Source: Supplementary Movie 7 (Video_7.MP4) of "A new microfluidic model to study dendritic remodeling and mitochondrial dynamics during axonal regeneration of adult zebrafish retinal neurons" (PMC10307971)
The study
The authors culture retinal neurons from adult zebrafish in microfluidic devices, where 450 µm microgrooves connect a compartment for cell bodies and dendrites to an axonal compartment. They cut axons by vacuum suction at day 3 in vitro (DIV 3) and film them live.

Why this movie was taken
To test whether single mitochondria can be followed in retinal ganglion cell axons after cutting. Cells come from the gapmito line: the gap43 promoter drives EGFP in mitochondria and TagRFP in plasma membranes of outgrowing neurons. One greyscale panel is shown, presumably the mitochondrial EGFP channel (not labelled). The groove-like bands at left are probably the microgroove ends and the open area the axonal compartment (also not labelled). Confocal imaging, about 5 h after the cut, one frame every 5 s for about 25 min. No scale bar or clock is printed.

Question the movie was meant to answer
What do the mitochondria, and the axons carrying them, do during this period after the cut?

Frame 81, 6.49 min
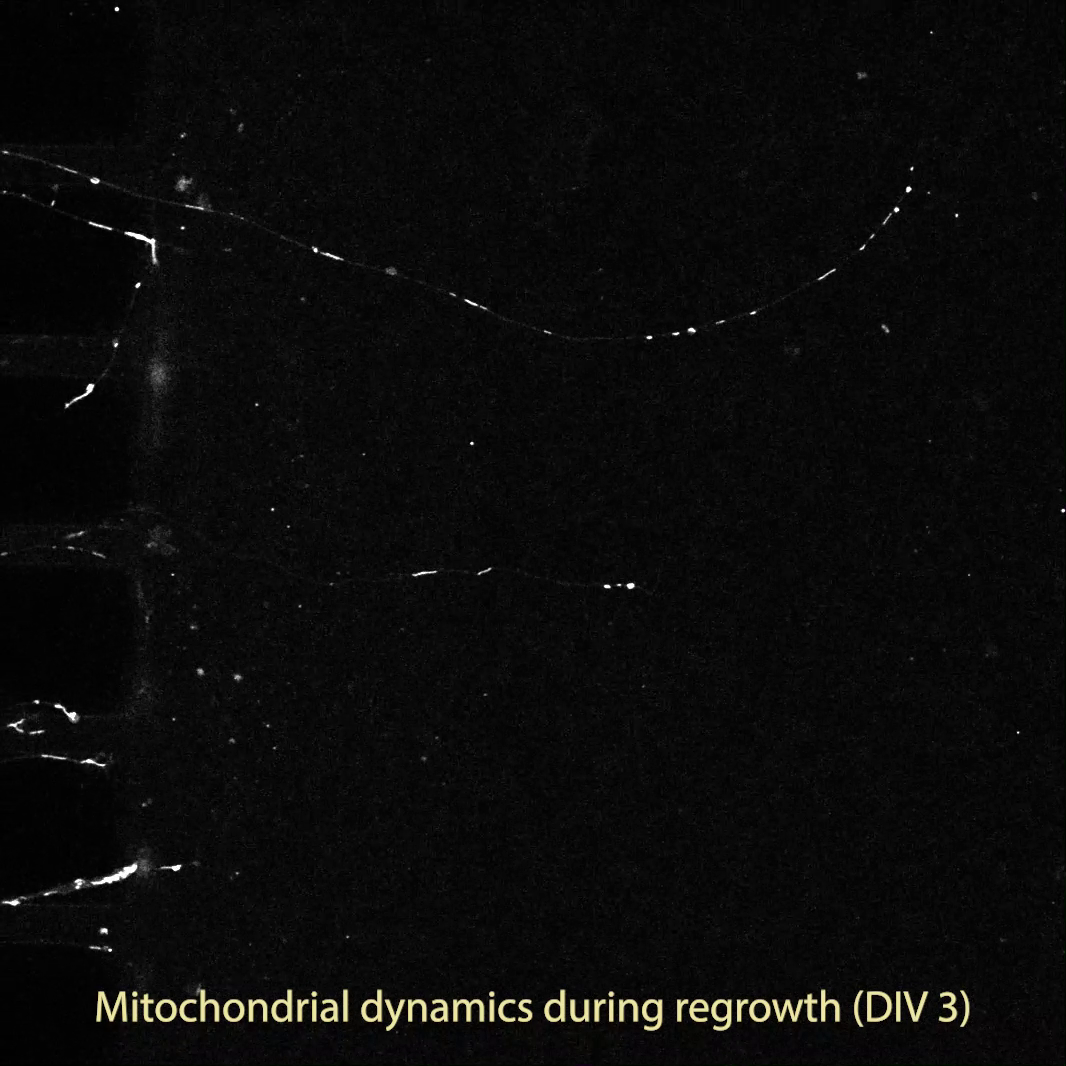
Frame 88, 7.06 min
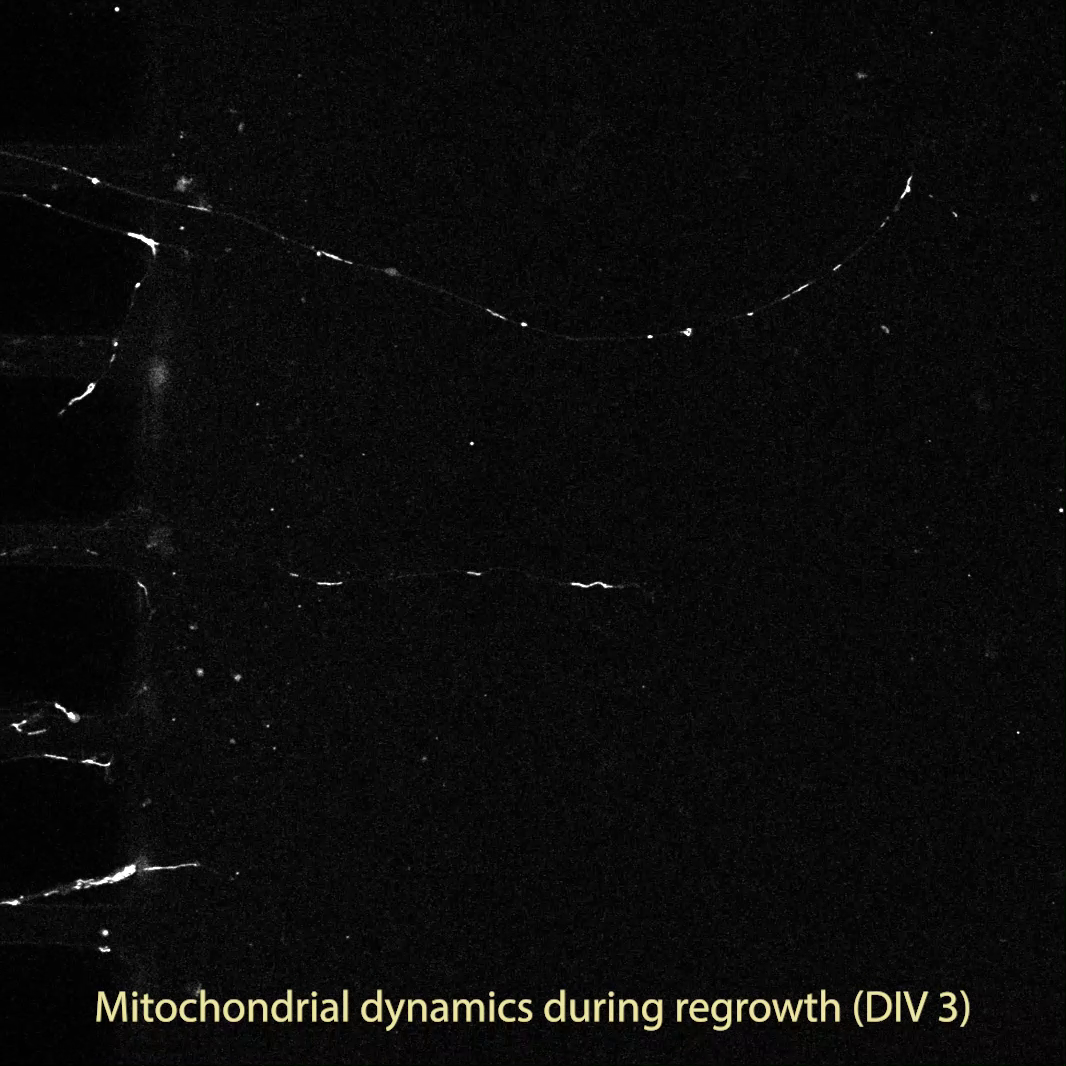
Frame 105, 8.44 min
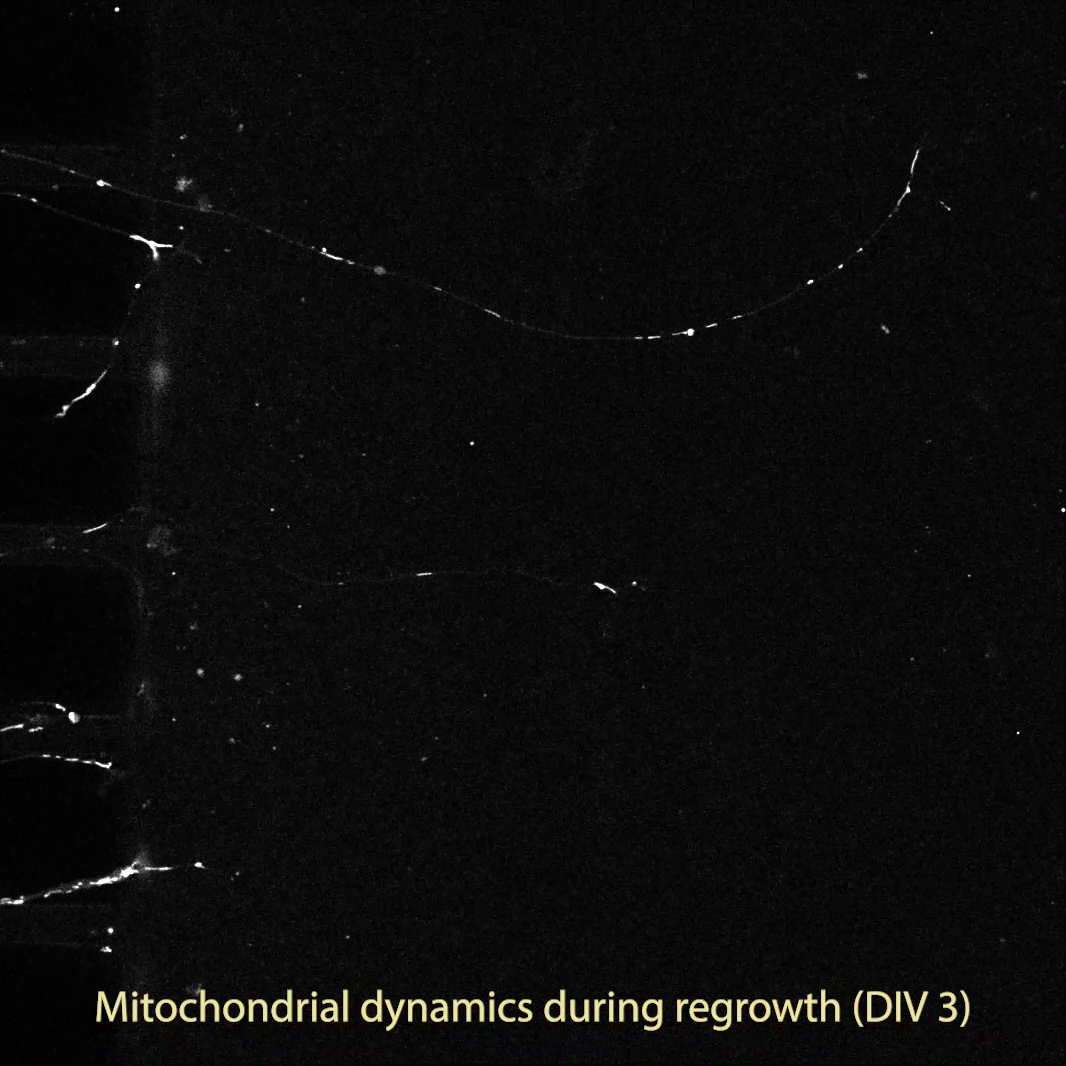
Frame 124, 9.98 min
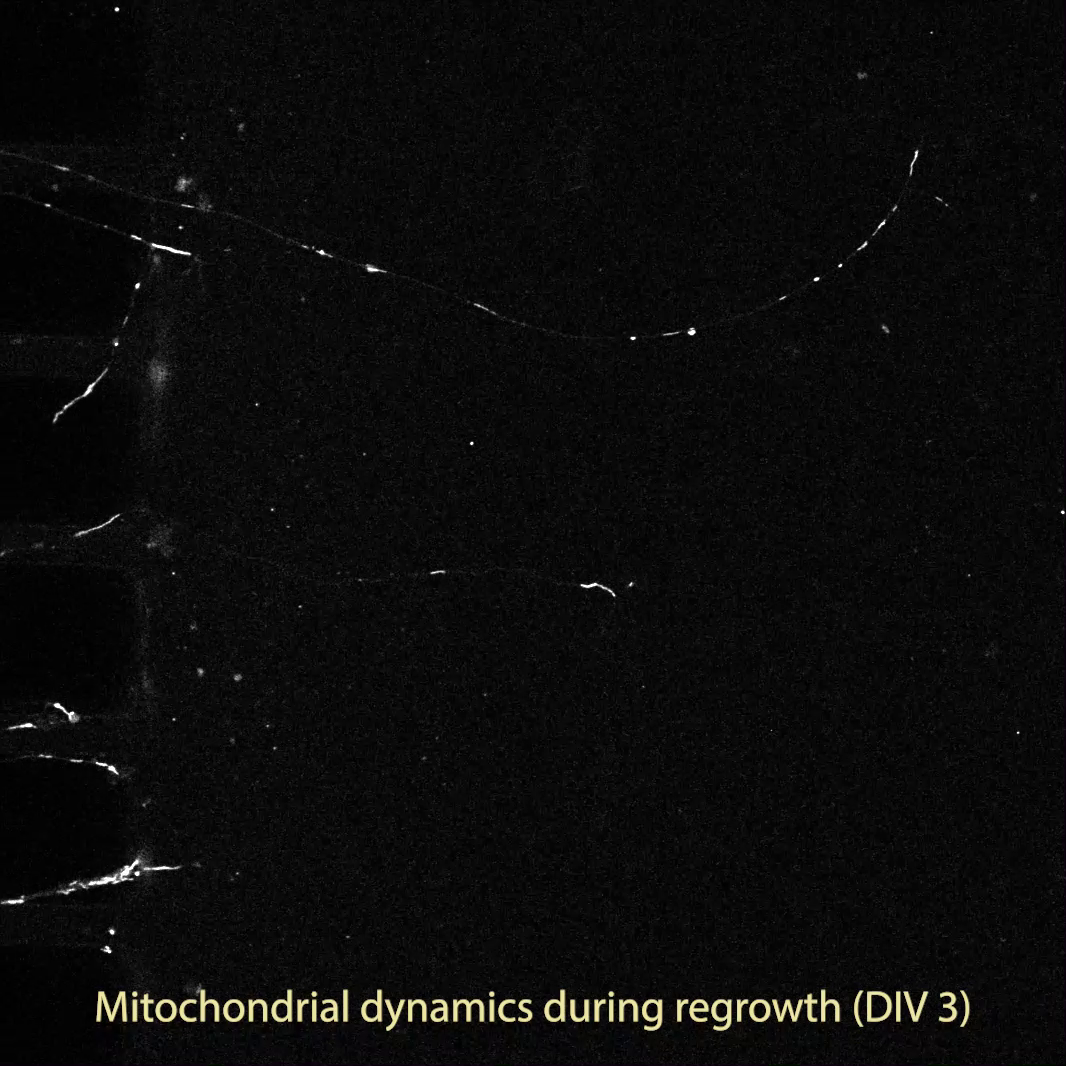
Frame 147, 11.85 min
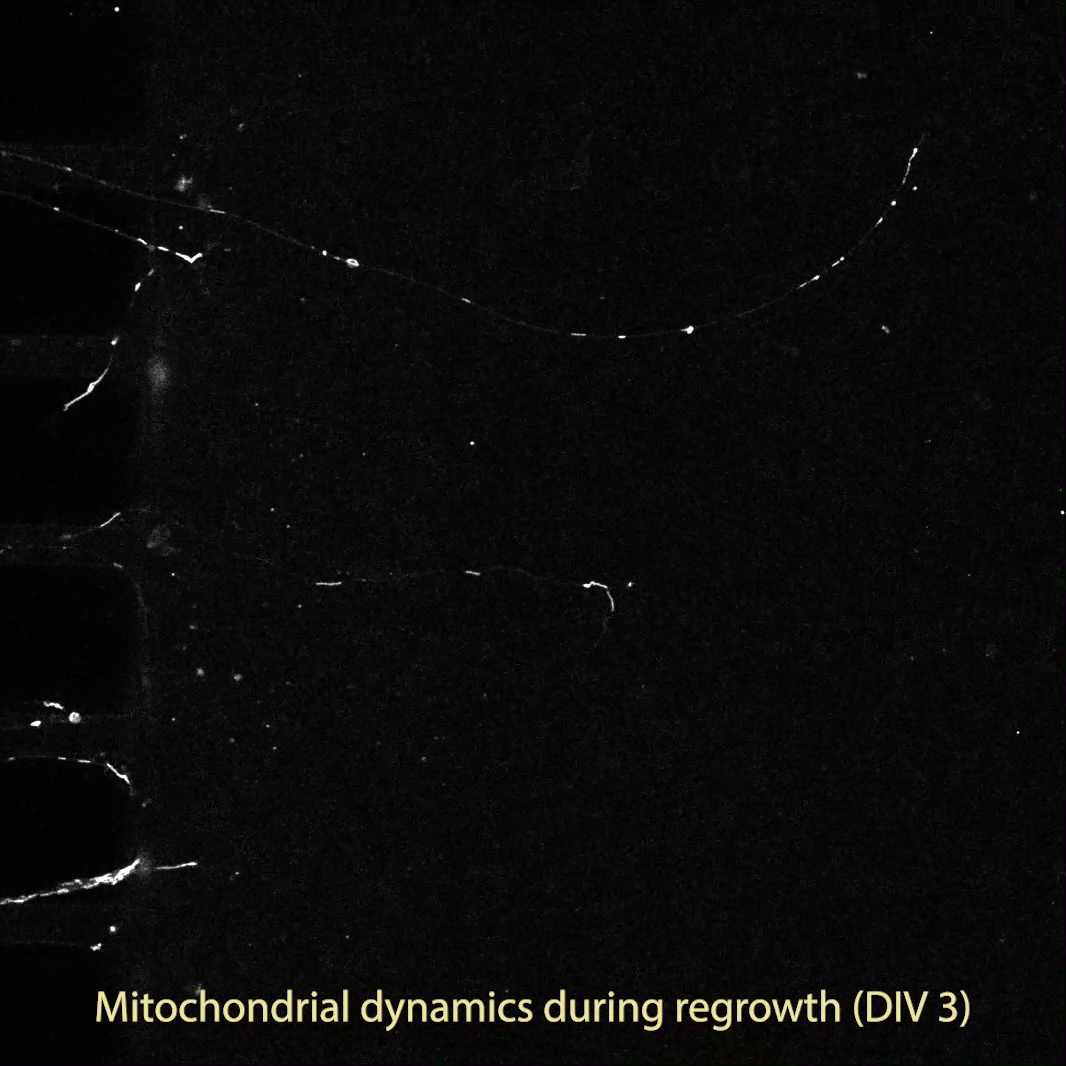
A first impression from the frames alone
A dim swelling-like body drifts slowly homeward past a docked mitochondrion, then turns back. Seen: the notes call this a dim 'stationary' spot, but the frames show it moving. It sits still until about 7.8 min, then creeps homeward through 9.3, 10.7, 12.8 and 14.2 min. It passes the nearby docked dot at about 14-14.5 min, lies clearly on the groove side of it by 15.7 min, and then edges back outward to the end. By eye it covers roughly two and a half groove widths in about 8 min, some ten times slower than the running mitochondria in the second axon. The docked dot does not go with it, so the shaft as a whole is not sliding. The body is rounder and more diffuse than mitochondria, and rods pass or join it, including the one that looks ring-like at 11.85 min. Inference: it could be a travelling varicosity, a swollen low-signal mitochondrion, or an autophagic compartment holding mitochondrial EGFP. Such slow, reversible travel fits ordinary fast transport poorly. A moving swelling would be a mobile local trap for mitochondria.

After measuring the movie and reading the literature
One travelling axon bulge with mitochondria curling inside
In one regrowing zebrafish retinal axon, one round body wider than the shaft crept about 100 pixels (very roughly 27 µm) toward the cell body over about 7 minutes and then edged back, while rod-shaped mitochondria were seen going into it, forming rings or folds within its outline, and appearing on its far side.

What cannot be tested comes first: the movie shows no membrane channel and no organelle marker, and there is one travelling body in one axon.

The first reader noticed that a dim round spot on the long regenerating axon is not stationary. That is right. A kymograph at the full 5-s rate, and a second from pixels beside the axis so that thin mitochondria drop out, show one wide object through all 309 frames. It rests until about 6 min, shifts slightly, leaves at 8.2 min, pauses from 11.3 to 12.5 min, passes a bright dot at 14.2-14.7 min, is innermost at 15.3 min and then edges outward. It goes about 105 px homeward at a mean of 13 px/min, about fourteen times slower than one running mitochondrion. With an assumed groove pitch of 50 µm this is about 27 µm at 3 µm/min. Field drift is below 0.4 px.

The dot is a poor landmark: it lies off axis, swaps sides and drifts outward. Homeward sliding of the shaft is still unlikely, because the two move oppositely.

Without rods the body is a smooth oval of 6.7 by 9.9 px on a shaft 2.6 px wide. Two rods are seen entering, three times a rod appears at its distal side, and in three episodes a ring or fold forms inside, clearest at frames 147-151, during the pause. The ring-like object of 11.85 min is thus a mitochondrion curled within the body. I read the body as a travelling varicosity, the dim fill being weak cytosolic fluorescence in a thicker stretch (about 72%). A large organelle hauled homeward and distending the axon would also bend mitochondria; it stays open (about 20%).

Bright signal lies in the body in about 72% of frames against a median of 6% in fixed shaft windows. But shaft windows reach 55% and one bare site held signal for 32 frames, so trapping is not shown. A second round body on this axon barely moves.

The source figures and passages opened describe moving and stationary mitochondria, fission, fusion and growth cone accumulation, not this event. Travelling pearls are reported in zebrafish sensory axons, and outward actin waves widen neurites at similar speed. Motile varicosities in goldfish retinal axons are a lead from memory that I could not open. This is one new case of a known kind; its fresh part is mitochondria seen entering and curling inside the travelling body.

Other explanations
1. Large organelle hauled homeward (amphisome, late endosome or autolysosome with residual EGFP), distending the axon, with mitochondria wrapping round it. About 20%. For: mostly homeward, stepwise; a ring round a dim core fits. Against: rods lie at varying places within the outline, sometimes across the middle (158, 174, 182, 292), and it rests or edges outward for over half the movie. Not excluded.
2. Swollen low-signal mitochondrion. About 4%. Against: persists 25 min while rods go in and appear beyond it without lasting merger.
3. Relay of mitochondria pausing at successive sites. Under 1%: unbroken off-axis track, and the body is visible without a bright rod while moving (frames 102-112).
4. Stage drift or homeward sliding of the shaft. About 1%: drift at most 0.35 px; dot and body move oppositely.
5. Extracellular debris, cell or bead. About 2%: rods bend within its outline.
6. Actin (growth-cone-like) wave: a possible mechanism. Speed fits (2-3 µm/min, PMC4805541) but those travel almost only outward. Untested.

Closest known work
NEAREST OPENED: PMC11661087 (passages read), live zebrafish touch-sensory axons: 'a traveling pearl, instances of bubble-like regions moving along an axon', one possible example over a short distance at 5-min intervals; cites fixed work finding large cargo inside pearls. Same: moving swelling of a zebrafish axon. Differs: embryonic, membrane label. Left as new here: a 5-s continuous track with reversal in a regenerating adult retinal axon, and mitochondria seen entering and curling inside.
PMC4805541 (passages read): actin waves at 2-3 µm/min widen neurites, nearly always outward.
PMC9406316 (passages read): about half of varicosities in cultured CNS axons contain mitochondria; static.
PMC7886671 (passages read): stress-induced reversible varicosities; no travelling in the passages.
PMC6131297 (passages read): axon diameter; no match.
PMC11706780 (abstract opening only): pearls-on-a-string and membrane mechanics.
Lead from memory, not opened and not found: Koenig and co-workers, 1985, motile varicosities in regenerating goldfish retinal axons. If correct, nearly the same phenomenon and cell type.

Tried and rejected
Stage drift and duplicates (none). Relay (unbroken wide track). Shaft sliding with the dot (opposite directions). Speed against occupancy: median -12.6 px/min occupied (65 frames) and -6.9 empty (21), strongly autocorrelated, so no coupling claimed. Trap: body 72%, but shaft windows up to 55% and a 32-frame dwell at a bare site, so not shown. Trackers: they disagree in frames 75-100 (-3.5 against -0.16 px/min) and at frame 190 (175 against 168); neither changes the main run. Repeats in Videos 2 and 5: wrong label.

